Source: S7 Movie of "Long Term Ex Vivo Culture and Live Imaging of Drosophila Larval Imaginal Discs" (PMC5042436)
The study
The authors test a medium for keeping Drosophila larval imaginal discs outside the animal for many hours, and use confocal time-lapse to follow cell behaviour in wing, antennal and eye discs, including the glia of the eye disc (retinal basal glia: carpet, surface and wrapping types).

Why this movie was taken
It follows one glial type. A mid-third-instar eye-antennal disc, in low-gelling agarose under insulin-supplemented medium at 25°C, expresses a nuclear fluorescent protein under C527-Gal4, used as a surface glia marker. Nuclei are shown in green; the movie caption says GFP.nls, the figure legend H2B-RFP. A related movie of similar length shows all retinal basal glia (repo-RFP.nls, also displayed green); file order and caption point to the C527 movie, but a swap cannot be excluded from the frames. Single panel, confocal z-stacks. 70 frames over 11.5 h, so about 10 min apart; printed clock in h:min:s. Scale bar 30 µm.

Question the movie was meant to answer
What do the labelled glial nuclei do over time in the cultured eye disc, in number, position and signal, and where and when does any change occur?

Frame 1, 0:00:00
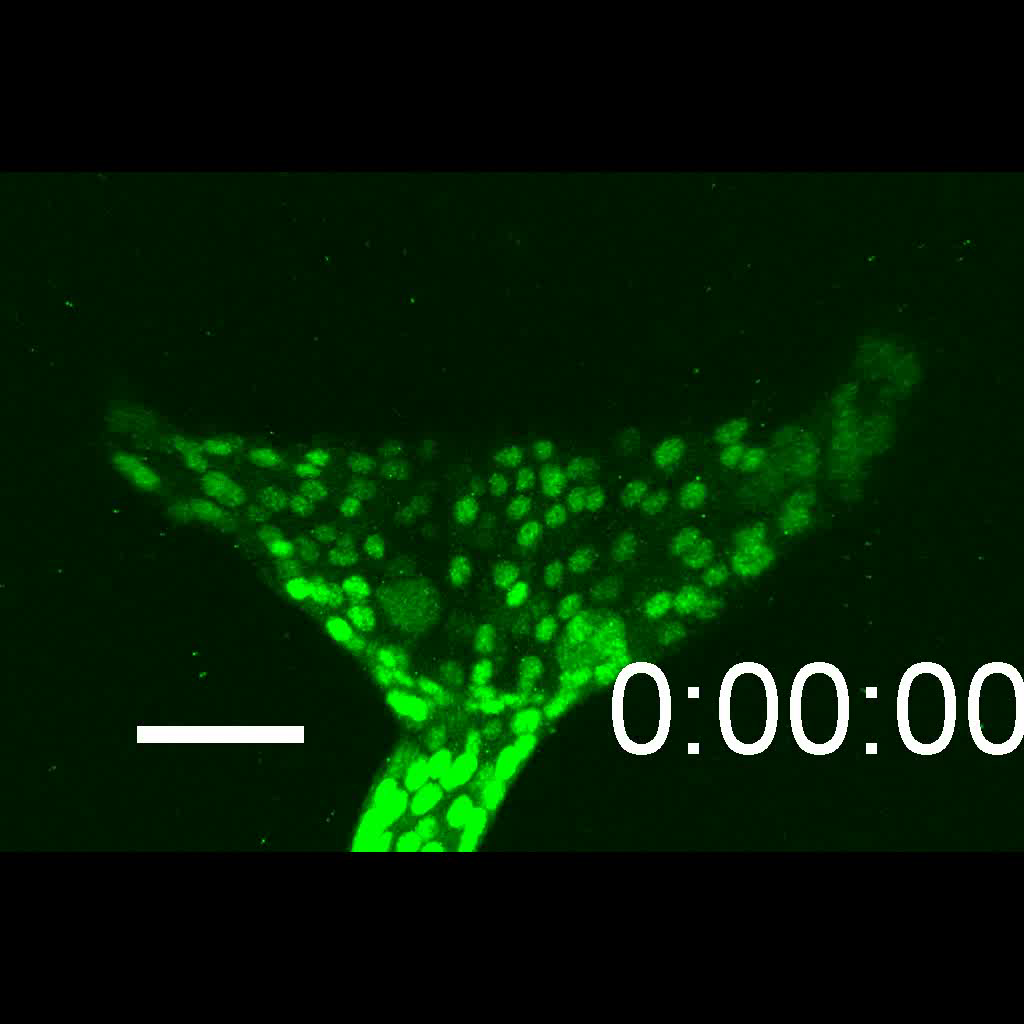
The labelled glia in this eye disc come from the optic stalk, the tube that carries photoreceptor axons from the disc to the brain. In earlier work, surface glia divide and migrate from the stalk beneath the retina, on both faces of a sheet formed by two giant carpet cells, while photoreceptors differentiate ahead of them. Surface glia that meet nascent axons can become postmitotic wrapping glia (PMC7595039). The movie tests whether this population keeps dividing, moving and maintaining its reporter outside the larva.

Migration is already well advanced: the stalk is packed with bright, often elongated nuclei, which fan out into about 80 small nuclei (roughly 4–5 µm) ending at a fairly even anterior front and tapering into a short and a long marginal arm. Two nuclei about 11–12 µm wide flank the stalk entrance, as expected for polyploid carpet glia. The companion pan-glial movie shows this same disc, with about 115 nuclei and far brighter carpet nuclei, so this one is the C527 channel, and the driver reaches carpet cells weakly. C527 signal falls from stalk to front, perhaps through driver activity or depth. The diffuse patches in the long arm are of uncertain identity. One frame cannot show movement or division.

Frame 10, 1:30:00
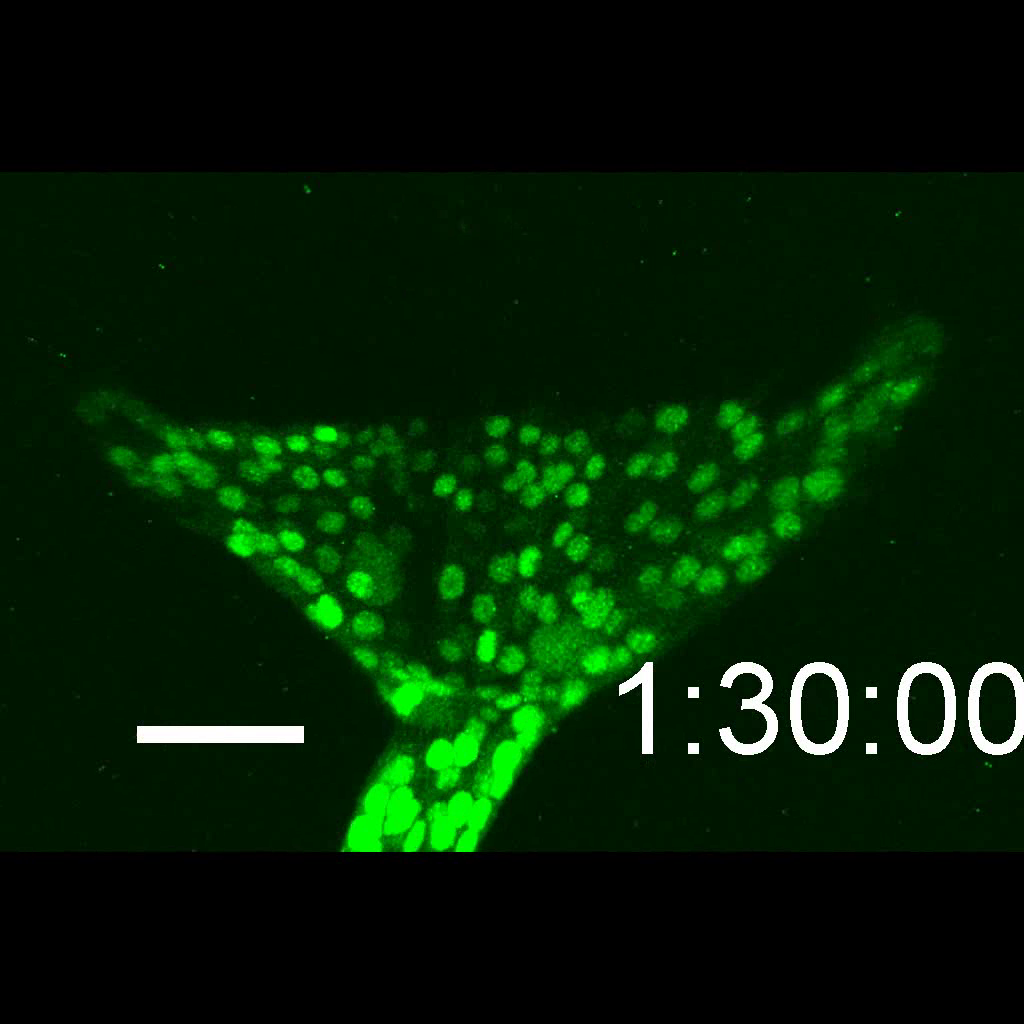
The glia are still cycling in culture: near the middle of the front, one nucleus gave way to a larger, fainter cloud at about 20–30 min. By 40 min two small nuclei stood in its place, and they persist here as a neighbouring pair. This sequence fits mitosis, in which nuclear-envelope breakdown would release an NLS reporter into the cytoplasm and the daughters would then re-import it. Such dispersal favours GFP.nls over H2B, which should stay on condensed chromosomes. The diffuse patches in the long arm resolved into several nuclei within 10 min, too many at once for mitosis, so overlap or settling of the explant is likelier.

The population also spreads: the front lies roughly 3–5 µm farther from the stalk, and nuclei now line the long arm almost to its tip. The two carpet nuclei moved separately. The one on the short arm's side went about 9 µm outward, mostly after 30 min, whereas its partner went about 5 µm toward the midline, mostly before 30 min. Opposite directions and different timing argue against a uniform drift of the disc, though local tissue flattening may contribute. Stalk nuclei remain bright and packed.

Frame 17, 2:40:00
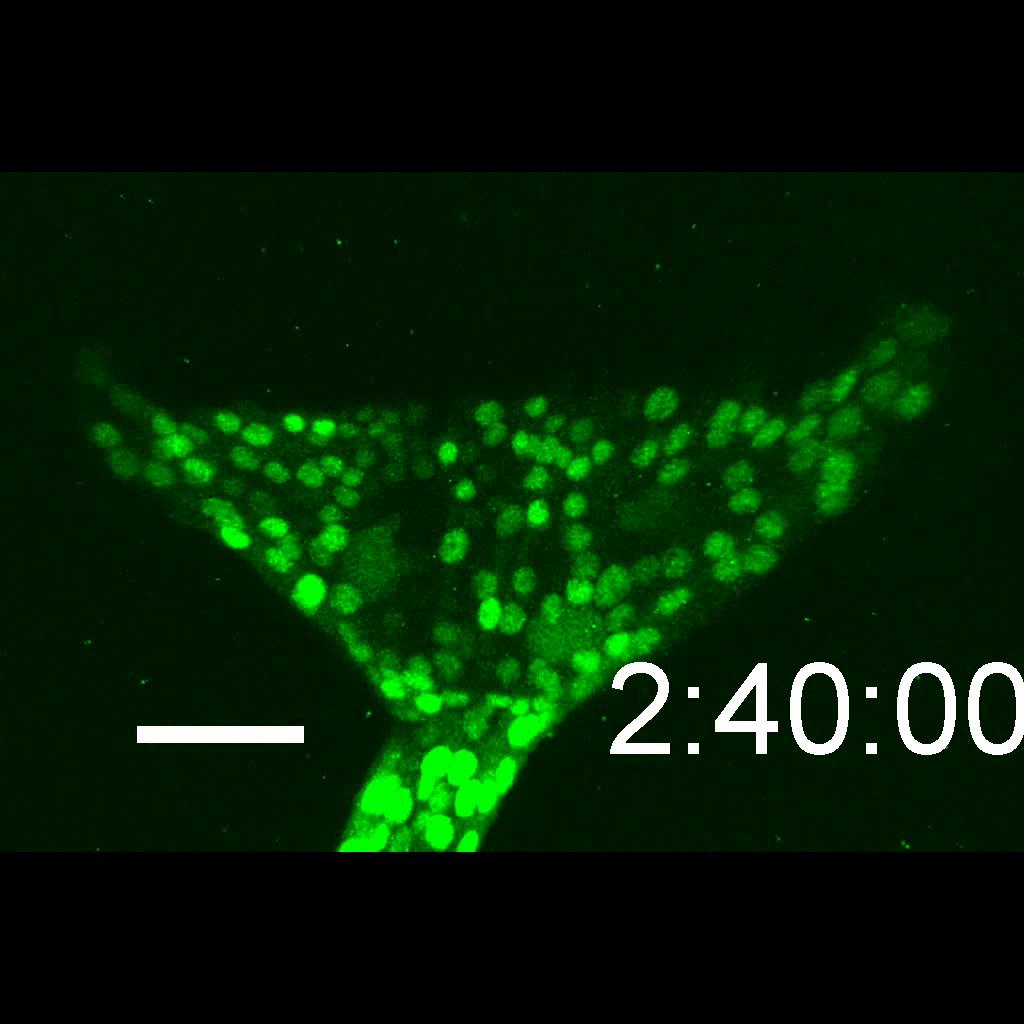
Another glial cell has divided, this time behind the front, between the long-arm carpet nucleus and the front. A compact nucleus was still visible there at 2:20, became swollen and dim at 2:30, and is now a faint, elongated cloud about 12–14 µm long. The C527 reporter shows no daughters yet, but the pan-glial reporter in the companion movie of this disc dispersed at 2:30 and already marks two compact daughters about 7–8 µm apart. That rules out focus loss or a rupturing, dying cell, and shows that division is not confined to the leading cells.

Small glia also move individually. Of the sister pair born at the mid-front at 0:40, one advanced about 6 µm while the other moved only about 2 µm, a mismatch that uniform tissue stretching would not readily explain. The carpet nuclei shifted only 2–3 µm, so their large early displacements were not sustained. The front gained at most a few micrometres, while discrete nuclei appear farther along one marginal tip, where the signal had been diffuse. The stalk remains densely populated.

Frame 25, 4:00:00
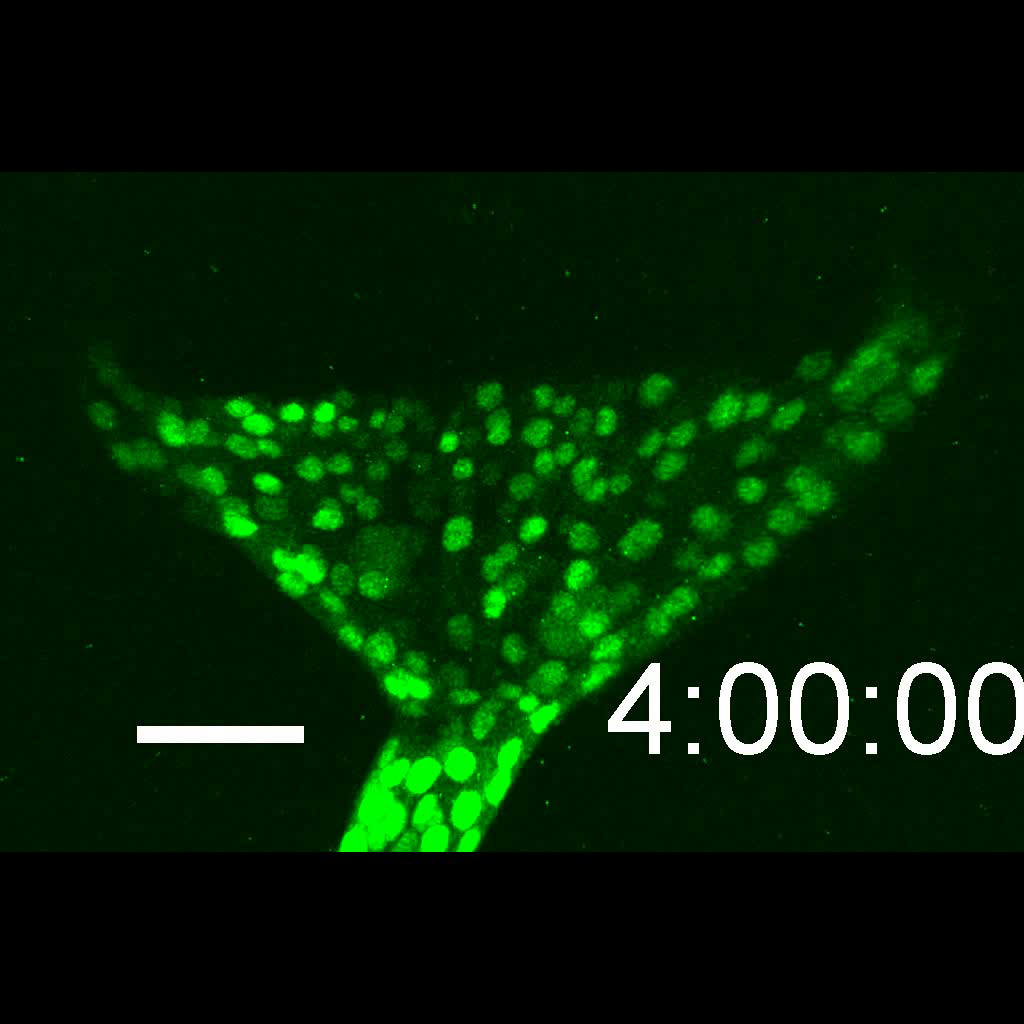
Glia are now streaming outward along the long arm's margin faster than the front advances, which favours active migration over passive spreading. Two nuclei followed along the margin from near the stalk entrance moved roughly 8–10 µm in 80 min while staying in file, and a larger nucleus beside the long-arm carpet cell moved about 9 µm into the field. That carpet nucleus shifted only about 3 µm and the front only 2–3 µm, so cells behind the front are catching up. Glia elsewhere often migrate as chains using neighbours, axons or matrix as substrate; that is a guess here, since only nuclei are labelled.

The diffuse cloud at 2:40 is gone. By 2:50 two faint small nuclei had formed at its ends, and the pan-glial reporter of the same disc shows both sisters staying close together afterwards, so the cell completed division. A new broad, dim patch at one marginal tip could be dividing or overlapping cells. The stalk remains bright and packed, so cells are still available there to supply the disc.

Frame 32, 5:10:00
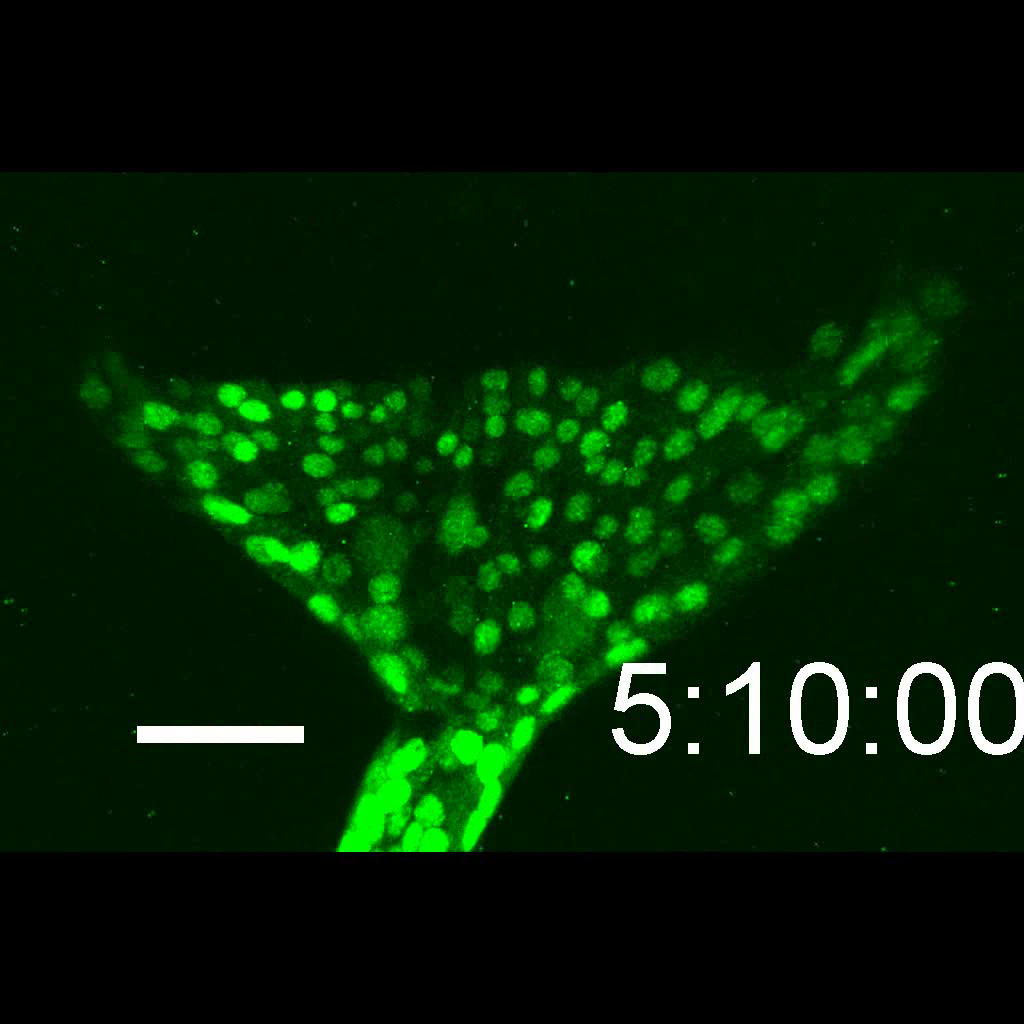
A glial cell behind the front completed division, giving the clearest sequence so far. Its nucleus, about 7-8 µm long against 4-5 µm for most neighbours, stayed compact until 4:20, spread into a dim cloud by 4:40 and stretched along one axis at 4:50. By 5:00 two small nuclei lay near the cloud's ends, as expected if the daughters re-imported the reporter after mitosis. The large size beforehand probably reflects growth and replicated DNA in G2. A second enlarged nucleus, between the two carpet nuclei, has just turned ragged and diffuse and may be entering mitosis. Division within the field therefore adds glia alongside those supplied by the stalk.

Migration continues: some marginal nuclei appear to have moved several micrometres outward, and the tip beyond the front now holds discrete nuclei, while the front gained only about 2 µm and the carpet nuclei barely moved. A gap has opened among the stalk nuclei, perhaps through departure toward the disc or rearrangement in depth.

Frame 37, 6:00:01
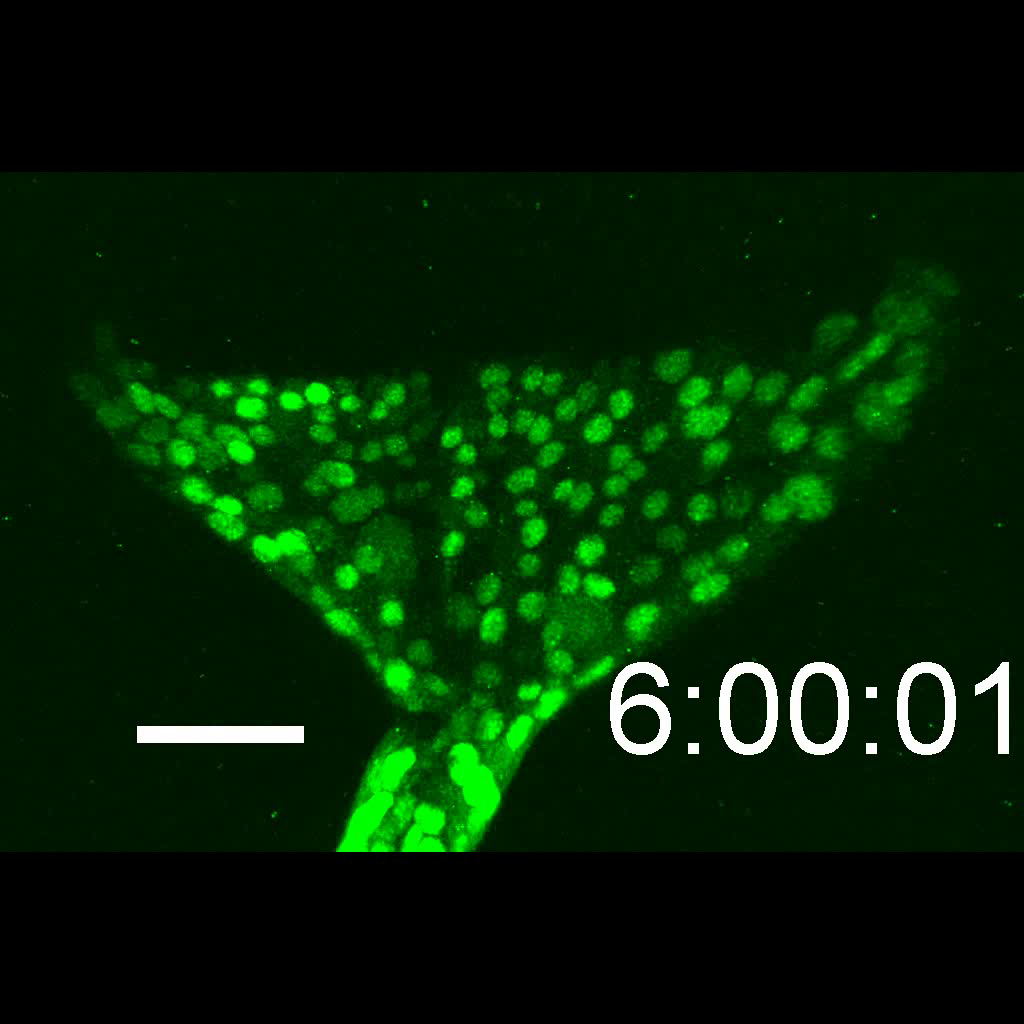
The surface glia are in a busy phase of division. The ragged nucleus between the two carpet cells was indeed entering mitosis: its reporter formed a rounded cloud at 5:20 and stretched along the stalk-to-front axis at 5:30. Two nuclei had re-formed by 5:40, and they now lie about 10 µm apart with another glial nucleus between them, so the daughters separate quickly. At the leading edge, a bright nucleus dispersed at 5:30, and two smaller ones now occupy its place, daughters sharing its reporter. A third cell divided just stalkward of the short-arm carpet nucleus: swollen at 5:10, dispersed at 5:20, two small nuclei at 5:30, and about 9 µm between them now. A fourth, on that carpet nucleus's frontward side, has spread into a dim oval since 5:50 and is probably entering mitosis.

Front and interior cells therefore both cycle halfway through the culture. The carpet nuclei stay large, intact and nearly still, as expected of non-dividing polyploid cells. A broad marginal patch has lasted at least 40 minutes, longer than the mitotic clouds, which favours overlapping nuclei. The front gained only 1–3 µm, and spacing between nuclei stayed about the same.

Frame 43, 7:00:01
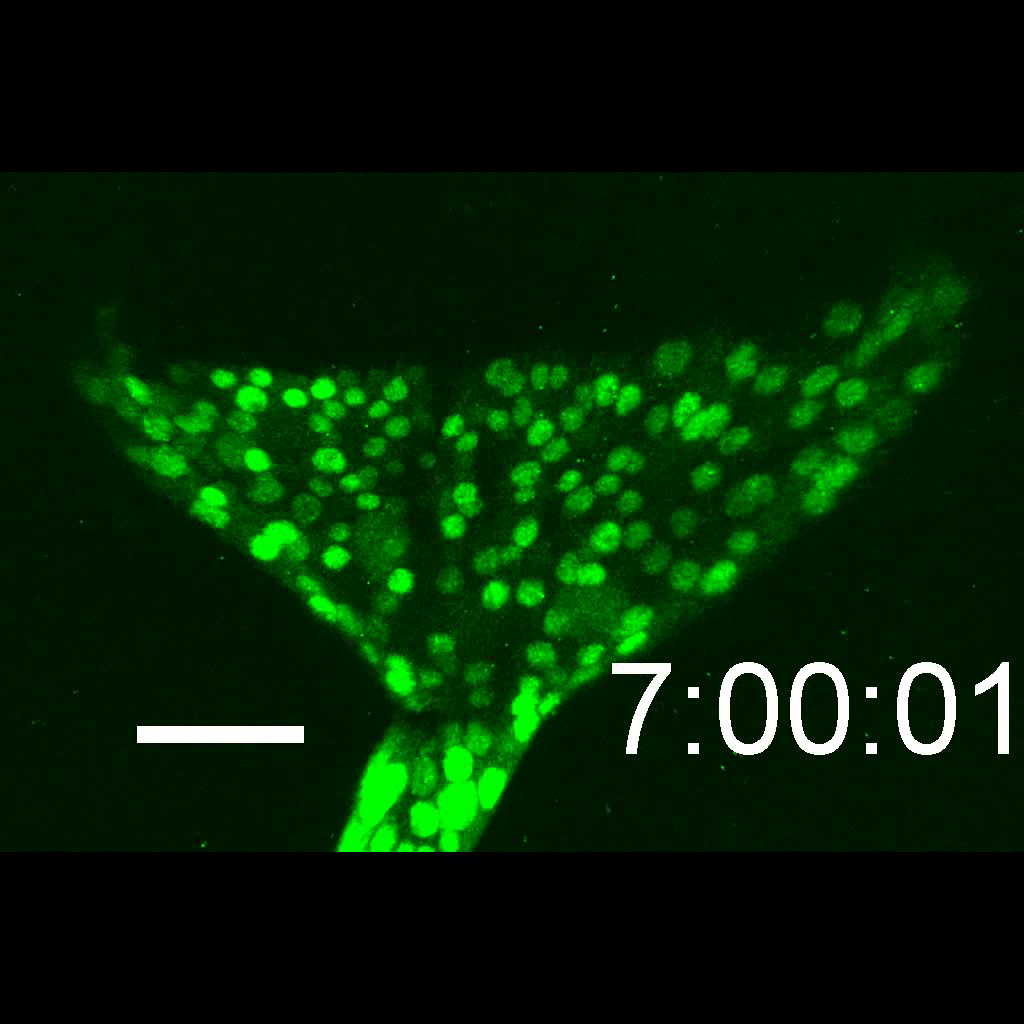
Division and migration continue side by side. Frontward of the short-arm carpet nucleus, the dim oval of the previous time point stretched at 6:10 into a band roughly 14 µm long, and by 6:20 two small, equal nuclei stood about 6 µm apart; they brighten and persist here. The elongation followed by paired small nuclei is what anaphase and reporter re-import would produce, so this glial cell completed mitosis.

Elsewhere, an elongated nucleus on the margin beside the long-arm carpet cell probably advanced about 8 µm outward, closing on the nucleus ahead, with others behind it. This fits continued file-like movement. Inside the field, one nucleus moved about 5 µm toward the front while its neighbour and the carpet nucleus moved about 2 µm, so the cells slide past one another.

The margin's broad patches are loosening: one stretched at 6:20 and now shows several lobes shifted outward, supporting overlapping glia. A large, dim nucleus stands just inside it; having persisted about 30 minutes, it is more likely a G2 nucleus or an overlap than a mitotic cloud. The front gained only 1–2 µm, while bright stalk nuclei changed arrangement, indicating that the reservoir remains mobile.

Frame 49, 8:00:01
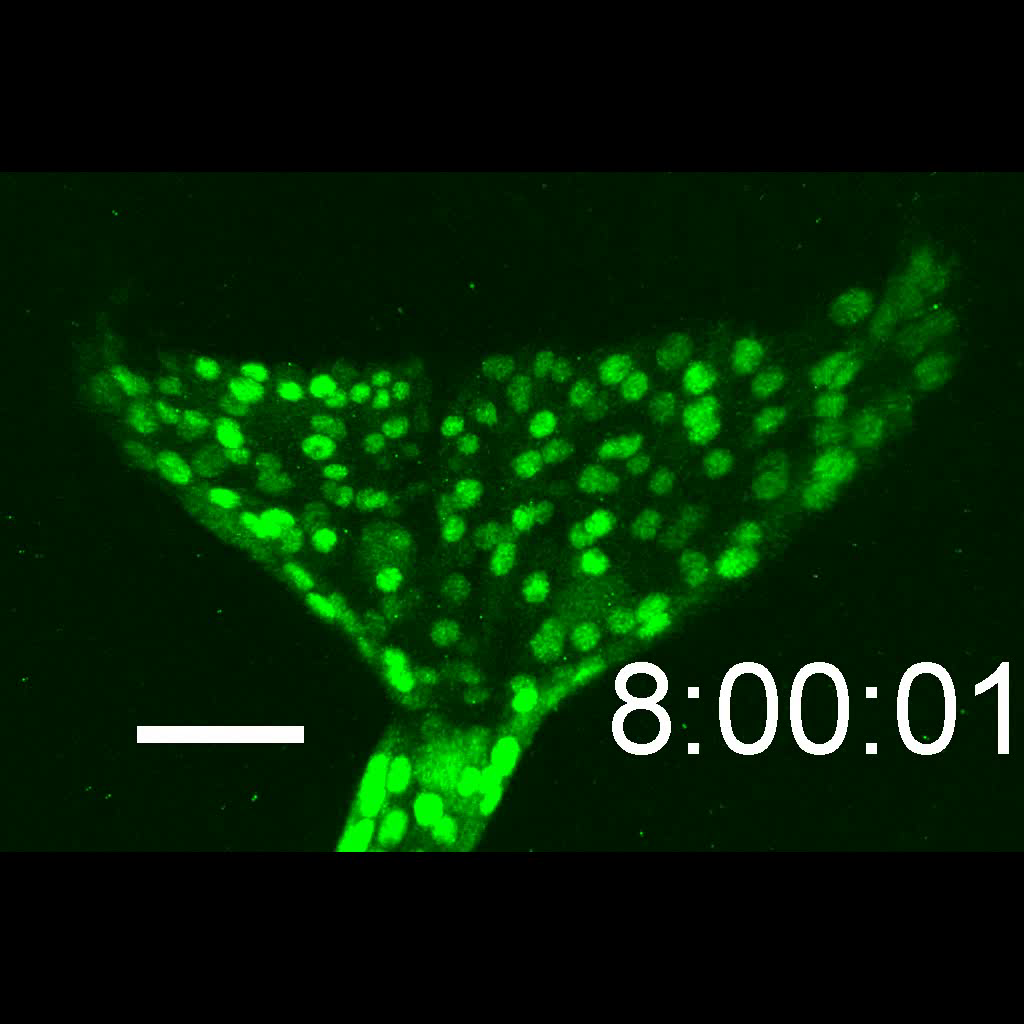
Glia are dividing at both ends of the field, at the front and probably in the stalk. At the leading edge, frontward of the short-arm carpet nucleus, a bright nucleus dispersed at 7:20, its cloud stretched at 7:30, and two small nuclei re-formed by 7:40–7:50; both now shine about 4 µm apart. Near the stalk mouth, where a bright nucleus had been compact until 7:50, a reporter cloud roughly 10 µm wide now fills the centre. The pan-glial reporter of the same disc dispersed at this moment too, which favours mitosis over a nucleus leaving focus, although no daughters have formed yet.

On the disc, glia keep sliding past one another. Beside the long-arm carpet nucleus, one of two touching nuclei advanced about 6–7 µm and drew up to the nucleus ahead, while its partner moved about 2 µm. The carpet nucleus itself hardly shifted. Along that margin, nuclei crept outward, and the far tip's haze now resolves into several discrete nuclei, consistent with continued supply.

The large dim nucleus inside the margin persists, ruling against a mitotic cloud. The front gained only 1–2 µm, and the nuclei behind it are no more tightly spaced than before.

